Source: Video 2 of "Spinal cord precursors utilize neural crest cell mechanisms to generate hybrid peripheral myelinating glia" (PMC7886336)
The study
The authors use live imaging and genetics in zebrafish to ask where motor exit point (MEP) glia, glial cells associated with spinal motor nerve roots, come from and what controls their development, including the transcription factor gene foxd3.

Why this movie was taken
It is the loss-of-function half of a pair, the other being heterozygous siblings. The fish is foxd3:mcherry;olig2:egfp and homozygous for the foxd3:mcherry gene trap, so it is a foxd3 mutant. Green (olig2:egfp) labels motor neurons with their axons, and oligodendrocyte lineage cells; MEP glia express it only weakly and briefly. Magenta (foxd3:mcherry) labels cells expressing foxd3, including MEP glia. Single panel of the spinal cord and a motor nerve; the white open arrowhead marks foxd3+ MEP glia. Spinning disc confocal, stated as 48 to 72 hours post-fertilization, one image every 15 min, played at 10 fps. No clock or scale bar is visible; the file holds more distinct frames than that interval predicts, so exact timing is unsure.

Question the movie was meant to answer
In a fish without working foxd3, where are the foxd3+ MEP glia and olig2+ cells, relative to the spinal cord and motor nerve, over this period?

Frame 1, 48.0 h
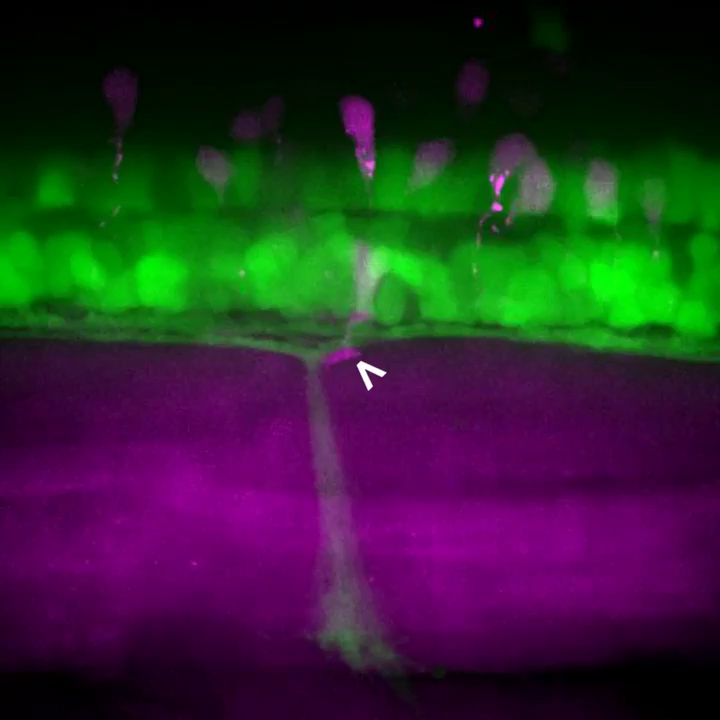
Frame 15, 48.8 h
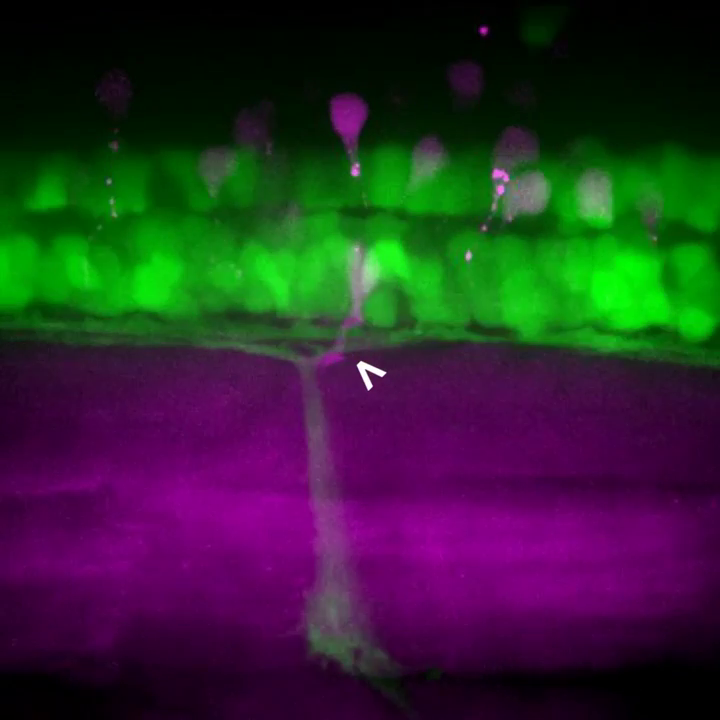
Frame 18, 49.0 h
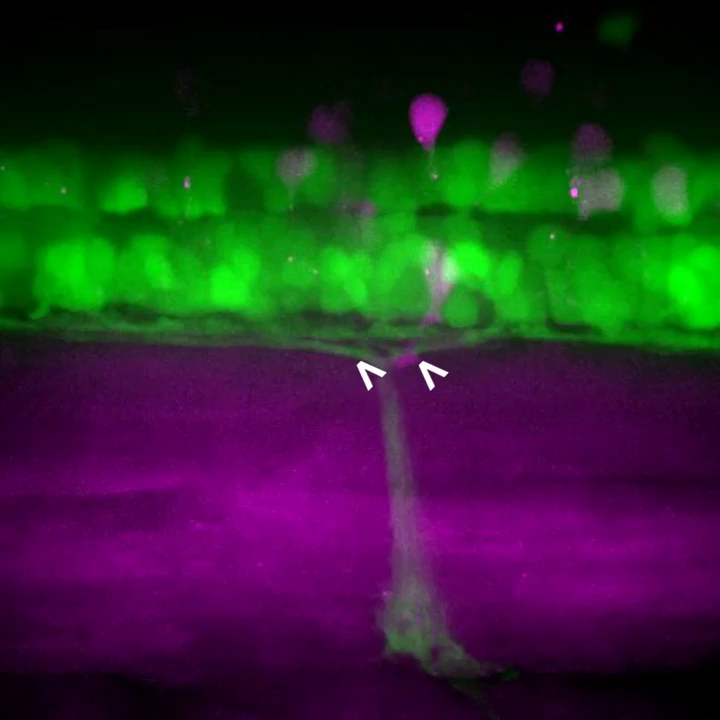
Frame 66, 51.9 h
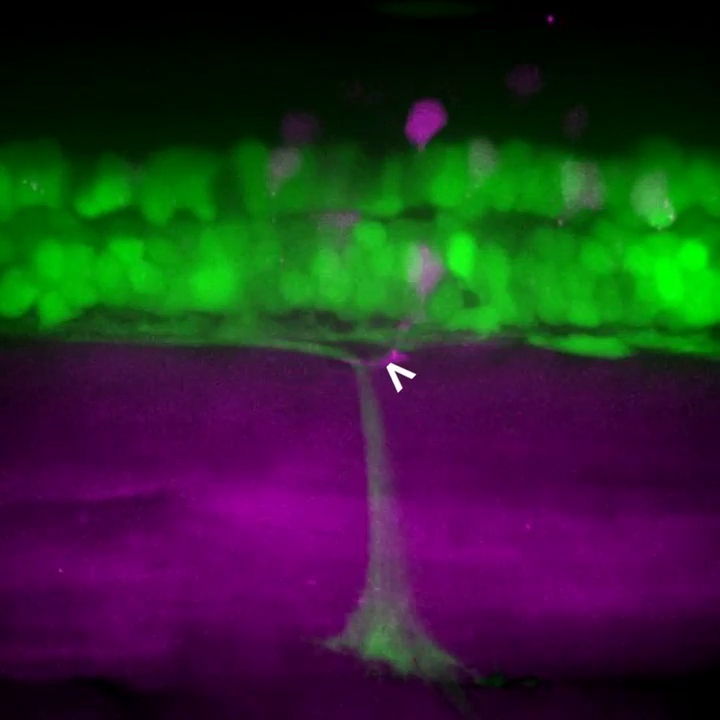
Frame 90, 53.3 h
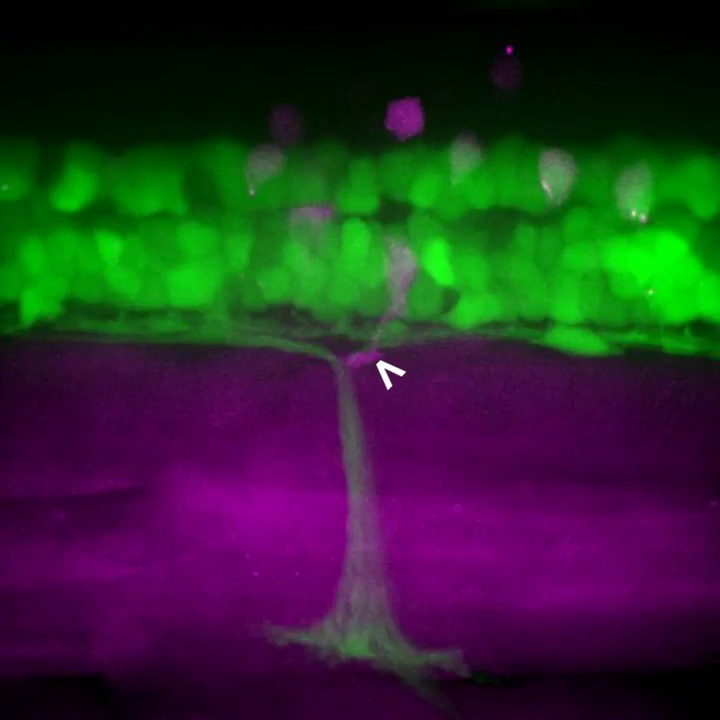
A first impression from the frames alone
A Foxd3-deficient glial cell appears to get its tip through the exit point but never its soma. Seen: a foxd3+ body in the motor column, a thin process crossing the axon tract and a small foxd3+ part beside the root are present from start to end. The process thins and thickens, puncta appear along it, and the soma does not descend. Inference: Foxd3 may be dispensable for reaching and probing the border but needed for soma translocation. That would separate two steps of delamination in one cell. Two touching cells would give the same picture.

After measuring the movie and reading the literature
Stalled glial cell with foot near nerve exit
In one zebrafish lacking the gene foxd3, one glial cell body stays inside the spinal cord for the whole recording while a thin stalk appears to link it to a small foot beside the nerve's exit, which is most simply the ordinary foot of a radial-type glial cell that never detached, although nobody has tested whether the foot is inside or outside the cord.

Three tests the idea needs could not be run: whether body and foot are one cell, whether the foot is outside the basal lamina, and whether Foxd3 loss causes the arrangement. What follows concerns one apparent cell in one mutant fish.

Seen: a foxd3+ body among the olig2+ motor neurons, a thin stalk across the ventral axon tract and a small foot beside the motor root, from first image to last. The body-to-foot distance is 89 +/- 6 px and the body does not descend; the gap grows slightly, from 87 to 94 px. The weakest point of the stalk exceeds the shifted-path 95th percentile in 94% of 135 images, and puncta lie in the tract in 78 images against 2 on each shifted path. In about 6% of images the link is not distinguishable. Repeated frames and jumps exist but do not create the pattern.

The body's failure to leave is the paper's own conclusion. That its tip got through is not shown. The foot is present at frame 1, so no crossing is filmed. In a side view, a radial fibre ending on the ventrolateral cord surface would look the same. The paper shows such fibres on MEP precursors in 48 hpf embryos and calls mutant cells radial-like and undelaminated. The simplest inference is a retained radial fibre and endfoot, so that reaching the border precedes exit rather than being a Foxd3-independent step of it.

Evidence against that reading: the foot measures 2-13 px below the green edge, though the edge estimate is unstable; mutant panels in Fig 3A and 3F place the spot just under the drawn line; and the body sits higher here than the floor-plate cells of Fig 3E. A short true protrusion remains possible.

Two touching cells are not excluded. Against them, three mutant panels look alike, the authors outline both parts together in Fig 3-S1B, and mutant nerves lack MEP glia (270 nerves) and DRG. HuC-negative and Sox10+ staining disfavours a neuron, but in other cells of the class.

No other movie is a matched test. Video 1 starts after exit and has its own foxd3+ stalk, possibly DRG; a DRG overlies the site in Video 6.

The nearest opened paper is the source itself, which has the stall and the radial shape and shows the spot in stills. What is left is its persistence in one cell. A transverse view with a laminin marker and single-cell membrane label would decide between the readings.

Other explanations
1. Two-step exit (about 15%): the tip crosses without Foxd3, the body cannot follow. For: foot at or just below the edge; puncta on the stalk. Against: already present at frame 1, no crossing filmed; no process seen running onto the nerve; normal precursors already have the fibre. Needs a basal lamina marker and Foxd3 restored in single cells: neither exists here.
2. Two touching cells, or a cell and debris (about 15%). For: the parts differ in brightness and the link is thin, lost in about 6% of images. Against: link above background in 94%; three mutant panels look alike; 0% of mutant nerves have MEP glia (270 nerves, 27 larvae, Fig 3C) and DRG are absent. Not excluded: needs photoconversion.
3. Inner body a neuron (about 3%). Against: HuC-negative and Sox10+ in other cells of the class, not this one.
4. Artefact (about 2%). Against: paths shifted along the same green tract show no stalk.

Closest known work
PMC7886336 (opened; source, nearest): same stalled cell, radial-like shape and failed delamination. Left as new: only the description that one cell's stalk and foot persist for the whole film.
PMC4181976 (opened, passages): normal MEP glia squeeze through the exit point and have dynamic thin processes; no foxd3 mutant in the passages read.
PMC10562931 (opened, passages): review; radial glial endfeet delineate the cord edge.
PMC9519887 (abstract only): motility and invasiveness separable in Drosophila delamination.
PMC2131750 (abstract only): soma movement and axon extension uncoupled in motor neurons at exit points.

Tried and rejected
Bleed-through making the stalk: rejected by shifted paths. Body descent: not found. Puncta moving from body to foot: not resolved. Foot inside or outside: not decided; the number leans outside but the edge measure is unstable. Matched control of the fibre before exit: none usable; Video 1 begins after exit, Video 5 with the cell at the boundary, Video 7's green is nuclear and the foxd3+ DRG masks the process, Video 6 has a DRG over the site. Absence of Sox10 in the lower spot as proof of no nucleus: dropped, as OPC Sox10 overlaps it. The first stalk measure included part of the body and was replaced by a check. The earlier wording that the foot does not bar OPCs was dropped from the main claim: overlap is in projection only.

